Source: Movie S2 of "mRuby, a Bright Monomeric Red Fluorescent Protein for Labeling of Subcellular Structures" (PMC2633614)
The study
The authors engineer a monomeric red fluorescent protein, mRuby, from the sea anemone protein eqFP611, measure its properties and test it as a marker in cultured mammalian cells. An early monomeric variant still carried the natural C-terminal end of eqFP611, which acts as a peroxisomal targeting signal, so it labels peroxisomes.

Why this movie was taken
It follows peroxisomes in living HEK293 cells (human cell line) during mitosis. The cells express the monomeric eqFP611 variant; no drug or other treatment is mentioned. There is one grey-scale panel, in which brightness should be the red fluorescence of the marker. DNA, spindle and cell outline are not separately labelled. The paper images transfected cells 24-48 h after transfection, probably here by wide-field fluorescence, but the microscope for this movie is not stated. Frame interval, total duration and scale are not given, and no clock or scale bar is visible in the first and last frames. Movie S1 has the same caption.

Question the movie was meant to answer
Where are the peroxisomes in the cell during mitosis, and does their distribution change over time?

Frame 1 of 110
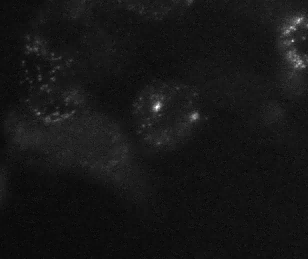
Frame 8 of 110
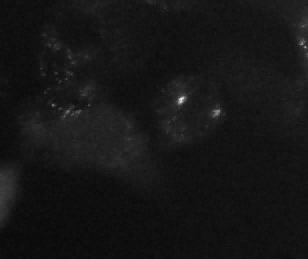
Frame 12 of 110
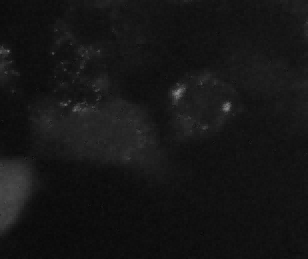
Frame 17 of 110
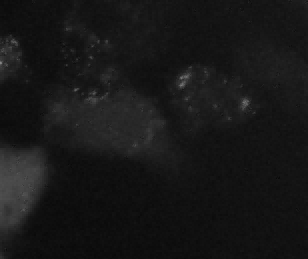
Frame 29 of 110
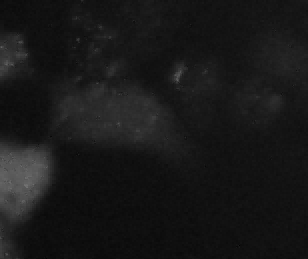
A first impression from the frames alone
The polar peroxisome clusters are unequal from the start, and only the brighter pole's daughter visibly keeps its cluster. Seen: in frames 1 to 8 the pole cluster nearer the hazy neighbour is clearly brighter and larger than its partner. After division, the daughter inheriting that pole keeps a compact cluster to about frames 53-56, while the other cluster is a faint patch from about frame 29. Known: centrosomes differ in age and can differ in microtubule nucleation. Inference: the older or stronger centrosome could collect and hold more peroxisomes, so the daughters would inherit differently organised pools. The weaker daughter may simply lie at another depth, so only the early imbalance is reasonably secure, and even that needs depth information.

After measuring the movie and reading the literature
Uneven peroxisome clusters, probably mostly focus and tilt
In one dividing human cell, one of the two peroxisome clusters at the spindle poles looks brighter and seems to last longer, but the gap narrows as the poles move apart, and in the only other movie a cluster that had faded to a haze became sharp again, so focus and tilt probably explain most of it.

What cannot be tested comes first: there is no depth stack, spindle label or centriole marker, so tilt, focus and centrosome age are all inferred.

Peroxisomes in this HEK293 cell gather into two compact clusters at the presumed spindle poles, as the source paper reports. The reader saw one brighter cluster whose daughter alone keeps it. Both appearances are in the pixels, in one division.

In frames 1-9 the cluster near the hazy neighbour has about 1.5 times its partner's flux and about 1.76 times its peak, far above noise. It is not wider. Over frames 10-13 the poles move from 38 to 55 pixels apart, the bright cluster shifts from inside the outline to the edge, and the flux ratio drops to 1.29, then 1.14. A tilted spindle levelling while it elongates would do this. In a wider aperture the ratio stays near 1.3, so a modest real imbalance is plausible. Depth clearly matters: in frame 3 the partner's peak halves while its total flux barely changes.

The partner cluster fades in about two frames, 27 to 29, and the faded patch resembles its earlier image blurred by about 5 pixels. The bright cluster loosens over about 16 frames from frame 56. The abruptness suggests defocus. Against that, the partner never regains a compact cluster, its sister stays sharp during the fade, and true dispersal would also conserve signal. Whole-daughter signal is nearly equal (0.99-1.14), but Movie S1 shows that such totals follow diffuse label, so this is weak.

Movie S1, one division, is the useful comparison. Its poles also look unequal, and one cluster becomes a haze, but its filtered peak rises again from 16 to 61 and the flux ratio between the clusters goes from 2.3 to 1.0. An apparently lost cluster can therefore return, most simply by refocusing, though re-clustering is not excluded. One-sided persistence is thus seen in 1 of 2 divisions.

The centrosome-age idea is reasonable but untested. Old centrosomes nucleate more microtubules in cultured human cells, and peroxisomes are unequally apportioned in some mammary epithelial divisions. The source paper asserts equal segregation without per-pole numbers; its Fig. 5 late-cytokinesis HeLa pair shows one compact and one looser cluster by eye, uncommented.

Verdict: early imbalance real in the image, modest and probably inflated by geometry; unequal persistence probably (about 70%) a focus effect. Low interest without z-stacks and a mother-centriole marker.

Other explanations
A. R's cluster truly dispersed earlier (about 30%). For: no recovery by frame 110; scattered sharp spots without a cluster in R at frame 84; L sharp throughout the fade. Against: two-frame onset, whereas L's later loosening takes about 16 frames (22.8 at frame 56, 11.7 at 72); Movie S1 recovery.

B. Real modest imbalance of peroxisome signal at the poles, of unknown cause (about 55%; compatible with the best explanation). For: r11 about 1.3 in frames 10-28; 2 of 2 divisions look unequal. Against: whole-daughter signal near equal, a weak test because diffuse label dominates; Movie S1 ratio reaches 1.0.

C. Older or stronger centrosome collects and holds more peroxisomes (about 4%). For: centrosome age biases microtubule nucleation in cultured human cells. Against: no marker; 1 of 2 divisions shows one-sided persistence. Untested.

D. Saturation, noise, drift or display scaling as the cause (<5%). Clipping is of L and would underestimate the ratio.

E. Neighbour haze inflating L (<10% as main cause): local annulus background was subtracted.

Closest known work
Nearest: PMC12033372 (opened, passages): total peroxisome content was unequally apportioned in a subset of mouse mammary epithelial divisions, with age-selective apportioning in basal cells. Same: unequal peroxisome inheritance. Differs: cell type, age labelling; no centrosome-age link in the passages read. Left as new: only the link to pole brightness and cluster lifetime, which is not established here.
PMC2633614 (opened, source): same polar clusters; states equal partition.
PMC11252449 (opened, passages): old centrosomes nucleate more microtubules and give slightly larger daughters in cultured human cells; suggests organelle inheritance could be biased. No peroxisome passage returned.
PMC4579388 (opened, passages): centrosome age alters kinetochore-microtubule stability; no peroxisome passage returned.
PMC13475681 (opened, passages): CD133 recycling endosomes favour the daughter with the younger centrosome; different organelle.
PMC6664238 (opened, review passage): peroxisomes cluster at poles; summarises Asare 2017 (PEX11b), which I did not find or open.

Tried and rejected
Measurements that went against my reading, or failed:
- R never recovers a compact cluster by frame 110, and L stays sharp while R fades.
- r11 flux ratio does not fall to 1: 1.32-1.33 in frames 10-28.
- Hand-anchored Movie S1 fluxes gave lower/upper ratios up to 3.5 in frames 49-55, apparently favouring one-sided persistence. Automatic anchoring put the upper cluster about 10-20 px away, and the ratio became 1.36 at frame 48 and 1.0 at 60-63. I use the latter.
- Whole-daughter totals: in Movie S1 the upper daughter is brighter on average (about 43 against 31) although its cluster was the fainter one. Totals therefore follow diffuse label, and the near-equal totals in this movie are weak evidence.
- Cell-half flux split at the pole bisector: 1.5-1.9 falling to 1.02-1.16 at frame 12; set by geometry, not used as evidence of equal content.
- Non-cluster contrast as an R-only focus test: fell in both daughters.
- Fade speeds cannot be compared between movies because frame intervals are unknown.

